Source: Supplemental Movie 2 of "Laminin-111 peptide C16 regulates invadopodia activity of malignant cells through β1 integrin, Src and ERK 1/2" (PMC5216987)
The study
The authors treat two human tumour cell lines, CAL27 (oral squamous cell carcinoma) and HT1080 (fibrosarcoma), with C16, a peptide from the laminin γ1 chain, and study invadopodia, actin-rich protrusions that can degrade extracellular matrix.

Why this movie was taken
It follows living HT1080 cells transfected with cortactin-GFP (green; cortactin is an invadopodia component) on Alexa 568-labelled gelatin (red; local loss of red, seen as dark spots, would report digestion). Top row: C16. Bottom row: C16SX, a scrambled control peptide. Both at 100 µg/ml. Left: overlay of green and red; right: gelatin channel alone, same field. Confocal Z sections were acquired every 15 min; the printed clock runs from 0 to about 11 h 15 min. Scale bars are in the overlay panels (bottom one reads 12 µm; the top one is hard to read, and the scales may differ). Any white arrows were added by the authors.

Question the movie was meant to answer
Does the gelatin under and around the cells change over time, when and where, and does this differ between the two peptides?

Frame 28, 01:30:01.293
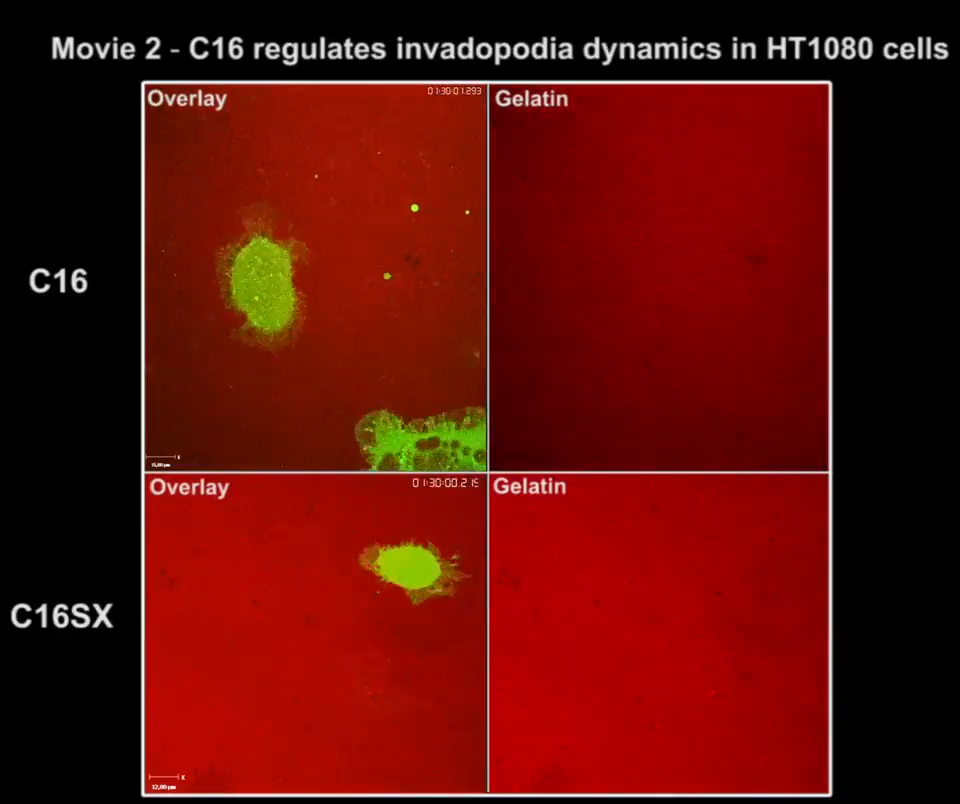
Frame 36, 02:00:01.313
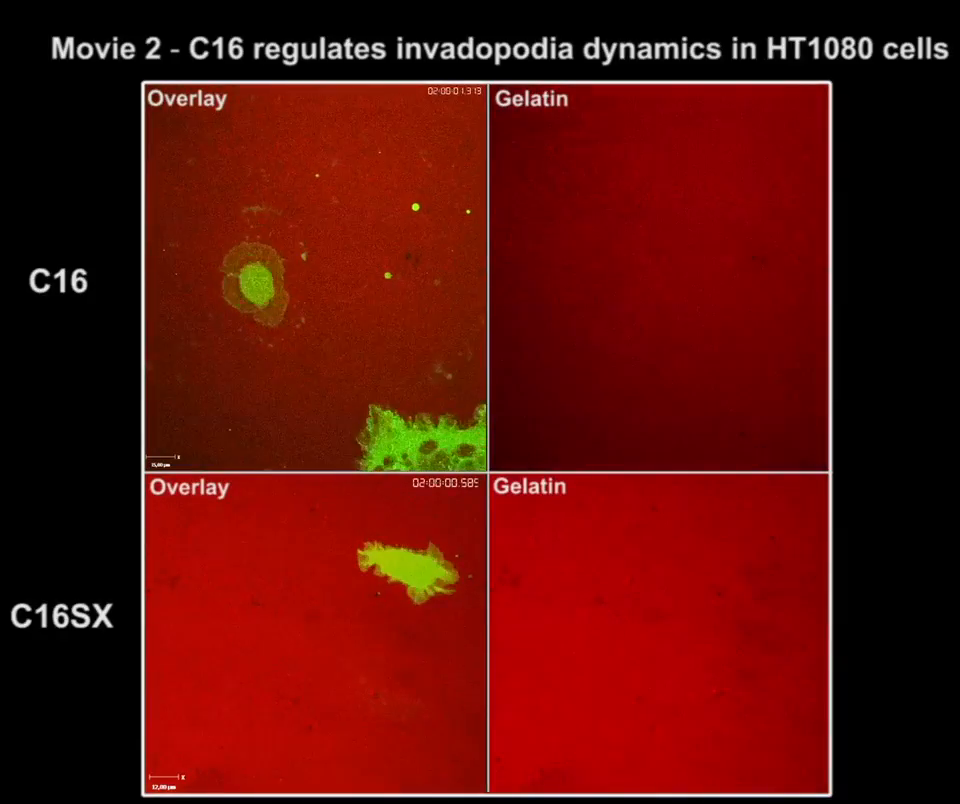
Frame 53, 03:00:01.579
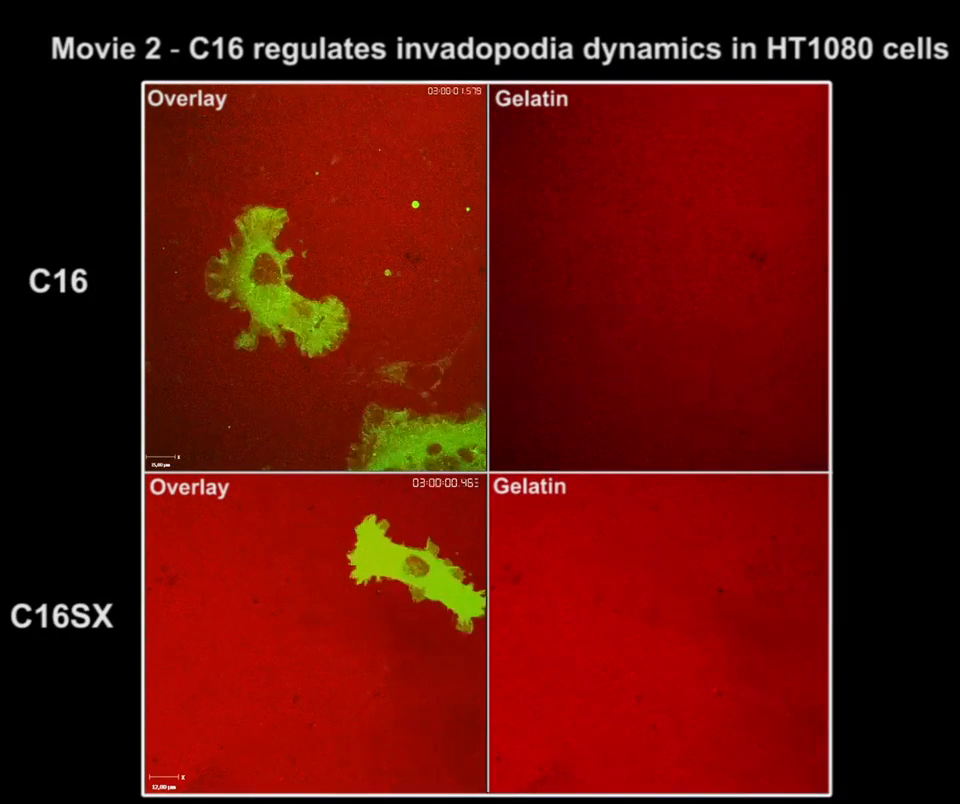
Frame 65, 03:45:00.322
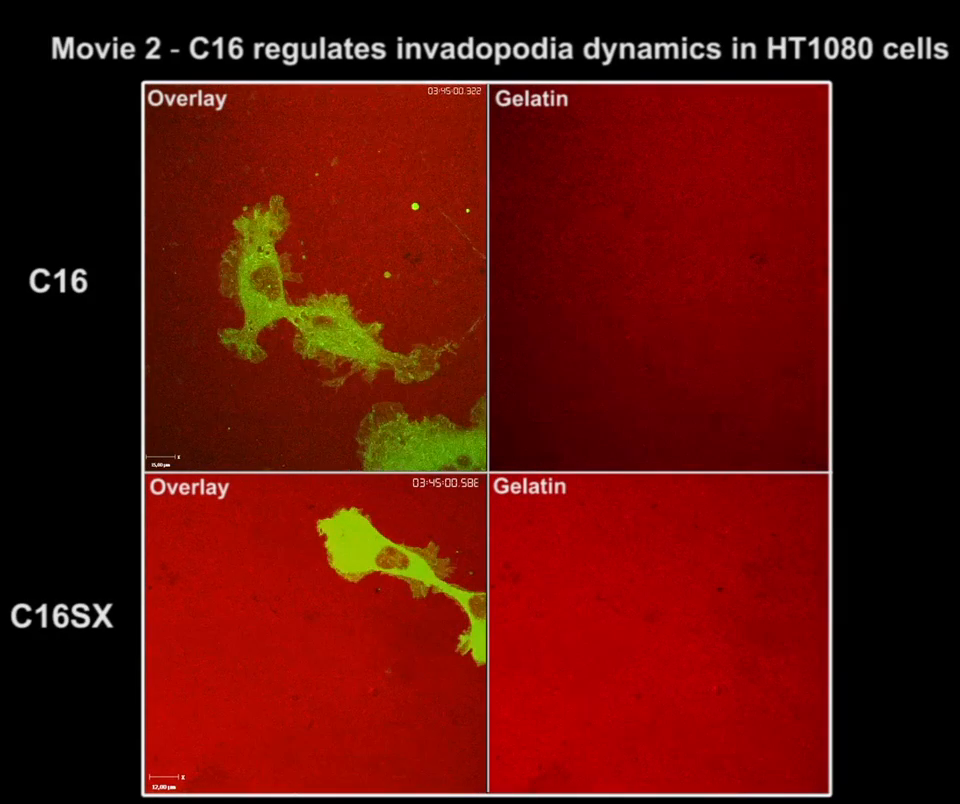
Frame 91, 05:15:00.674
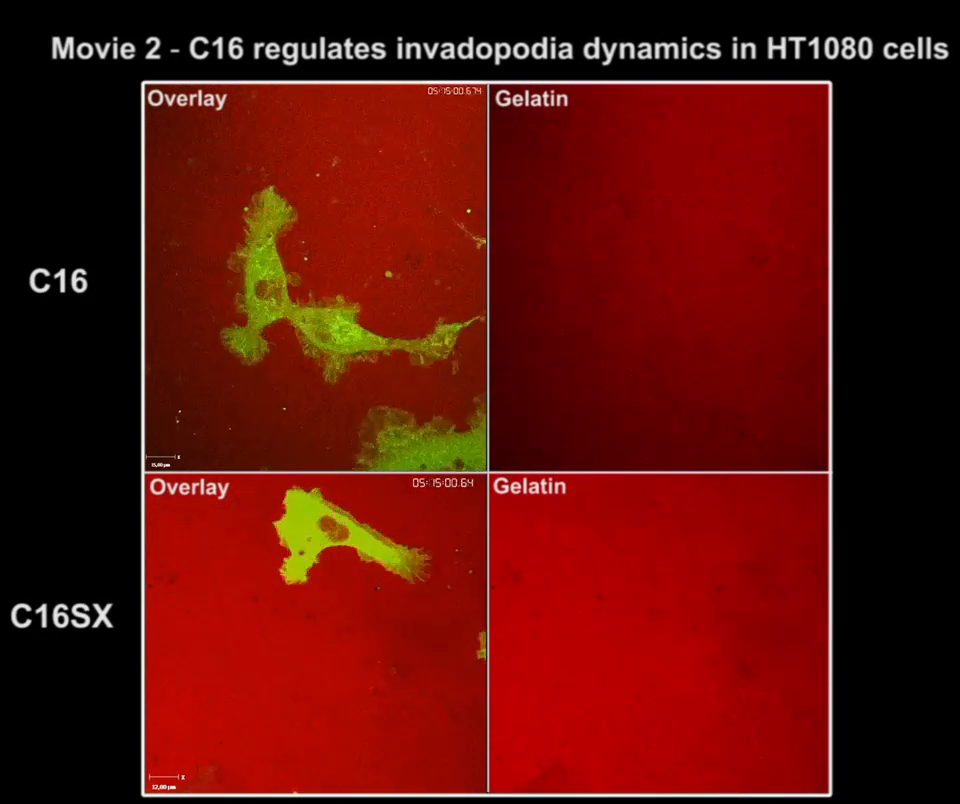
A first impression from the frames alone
A daughter re-spreads to the mother's old anchor site, and punctate gelatin loss later appears close to it. Seen: as the mother rounds, she leaves arc-shaped cortactin-positive remnants at one end. By 2:45-3:00 the upper daughter's ruffle has grown back to about that line. The ruffle then keeps re-fanning within a few micrometres of it for roughly eight hours, and the most punctate gelatin loss is reported beneath it. Established: in other adherent cells, retraction fibres and residual adhesions kept through mitosis guide daughter re-spreading. Inference: an inherited adhesion site may pin the protrusion and so concentrate later invadopodial digestion. The link to digestion is speculative because the loss starts hours later and the fan shifts sideways slightly.

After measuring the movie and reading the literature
Daughter returns to mother's edge; digestion lies elsewhere
In the one divided cell that could be tested, a daughter spread back to the line where its mother had been attached but soon moved past and beside it, and the matrix digested later showed no preference for the mother's old attachment mark.

First, the limits: one division, one arc, no adhesion marker and no perturbation. None of the other four movies showed a dividing cell in the sampled frames, so nothing could be repeated.

The C16-treated HT1080 cell in the upper panel rounds from 1:30, leaving cortactin-positive material on the gelatin: a clear arc at its upper end, plus dots and a larger piece on the right flank and below. After correction with three debris particles the arc stays in place. The upper daughter's edge advances from y=160 at 2:30 to 124 at 3:00, the arc's own line (123), and pauses for about one interval. The daughters then cover 69% of the mother's area. This part of the observation is real.

The rest is weaker. By 3:30 the edge has passed the arc. Over the next eight hours it lies on average about 7 µm beyond it and its tip about 9 µm to the side; the left half of the arc is mostly uncovered.

Gelatin loss is real: the distal patch falls to 0.68 of baseline against a background SD of about 0.015, and the authors arrow it in Figure 3C. Its centroid is about 12 µm from the arc's, and 24% of the arc lies inside it. Among translated placements the arc ranks at the 37th percentile for loss. In the distal footprint loss follows how long the cell stayed (rho 0.51), and hardly closeness to the arc (0.08; -0.06 given dwell). Registration errors of 3 px alter the overlap a lot, but not this ranking.

I first took long residence as a general explanation. A wider test narrowed it. The association holds in five of five boxes on the two daughters (rho 0.47-0.90) but not in the one undivided neighbour (-0.01), whose loss lies mainly at a leading corner. Only half of all long-occupied pixels show loss, and the C16SX cell shows almost none. Residence is therefore not sufficient, and its causal role is untested. Some diffuse loss under cell bodies could be optical.

I conclude that a direct inherited digestion site is disfavoured in this cell; an indirect effect of the maternal footprint remains possible but unsupported. Return to the mother's footprint along retraction fibres, and escape from it under oncogenic Ras, are published. That HT1080 carries mutant N-Ras is established; applying it here is inference. The source paper shows the loss, but in the passages and figures read, not the division.

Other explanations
A. Inherited adhesion site pins the ruffle and concentrates digestion (the reader's idea): about 5%. For: the edge reaches and briefly pauses at the arc; the deepest patch is at the same end. Against: overshoot, sideways shift, no excess loss on the arc. The largest right-flank remnant (163 px) has loss 0.018 at dwell 0.04, but this only shows that a remnant without re-occupation is not enough.
B. Indirect version: the mother's footprint sets the daughter's axis, and so where margins later settle: about 10%. For: 60% of the patch lies in the 0-1.25 h maternal footprint. Against: in the distal footprint pre-mitotic occupancy correlates negatively with loss (-0.29), though +0.15 in the upper half; 40% of the patch lies outside.
C. Drift or misregistration: about 5%. Shifts of ±3 px move arc overlap from 0.02 to 0.55 and arc rho from -0.19 to 0.34, so the exact overlap is soft; it never exceeds the translated-arc mean of 0.55, and dwell beats arc proximity in all nine shifts.
D. Shadowing or focus loss under cell bodies: about 15% for the diffuse patches, whose loss follows the bodies closely (rho 0.85-0.90). Against: the dense neighbour and the C16SX cell give almost no such loss; far background stays at 0.99-1.01.
E. Local control of digestion by cell state or peptide, independent of dwell: not excluded, given the neighbour.

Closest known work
PMC7614879 (opened), nearest: mitotic retraction fibres are a memory of interphase shape, daughters re-occupy the mother's footprint, and oncogenic Ras-ERK breaks fibres so daughters escape it (Jaccard used). Same: re-spreading to the maternal margin, then escape. Differs: MCF10A; no gelatin or cortactin in the passages read. Left as new here: only a negative in one cell, that digestion did not favour the maternal mark.
PMC13244953 (opened): states that reticular αVβ5 adhesions persist through division and transmit spatial memory, citing Lock 2018 (not opened). No invadopodia link in the passages read.
PMC6122981 (opened): adhesion complexes are remodelled before mitosis; background.
PMC5540285, PMC7926356 (search abstracts only): integrins β3 and β1 in invadopodial degradation. No search hit described mitotic remnants setting later digestion sites.

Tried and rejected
Gelatin phase correlation was dropped as the drift reference because it missed the alternating ~2 px vertical jitter seen in the debris; a debris particle lost by the tracker was left out. Tested without support: arc overlap, distance to all remnants (rho 0.00), matched dwell, translated arc, ±3 px shifts. My own wider claim, that digestion follows dwell in general, was tested in six boxes and withdrawn: it fails in the neighbour. One run failed on an array-width mismatch and was redone. Painted arrows were not masked in checks (141 arrow-mask pixels in the top patch box); masking changed the distal dwell rho from 0.51 to 0.47. The C16SX panel was measured without drift correction (gelatin shifts up to about 3 px after 2:30). Movie 5 was judged by eye only.

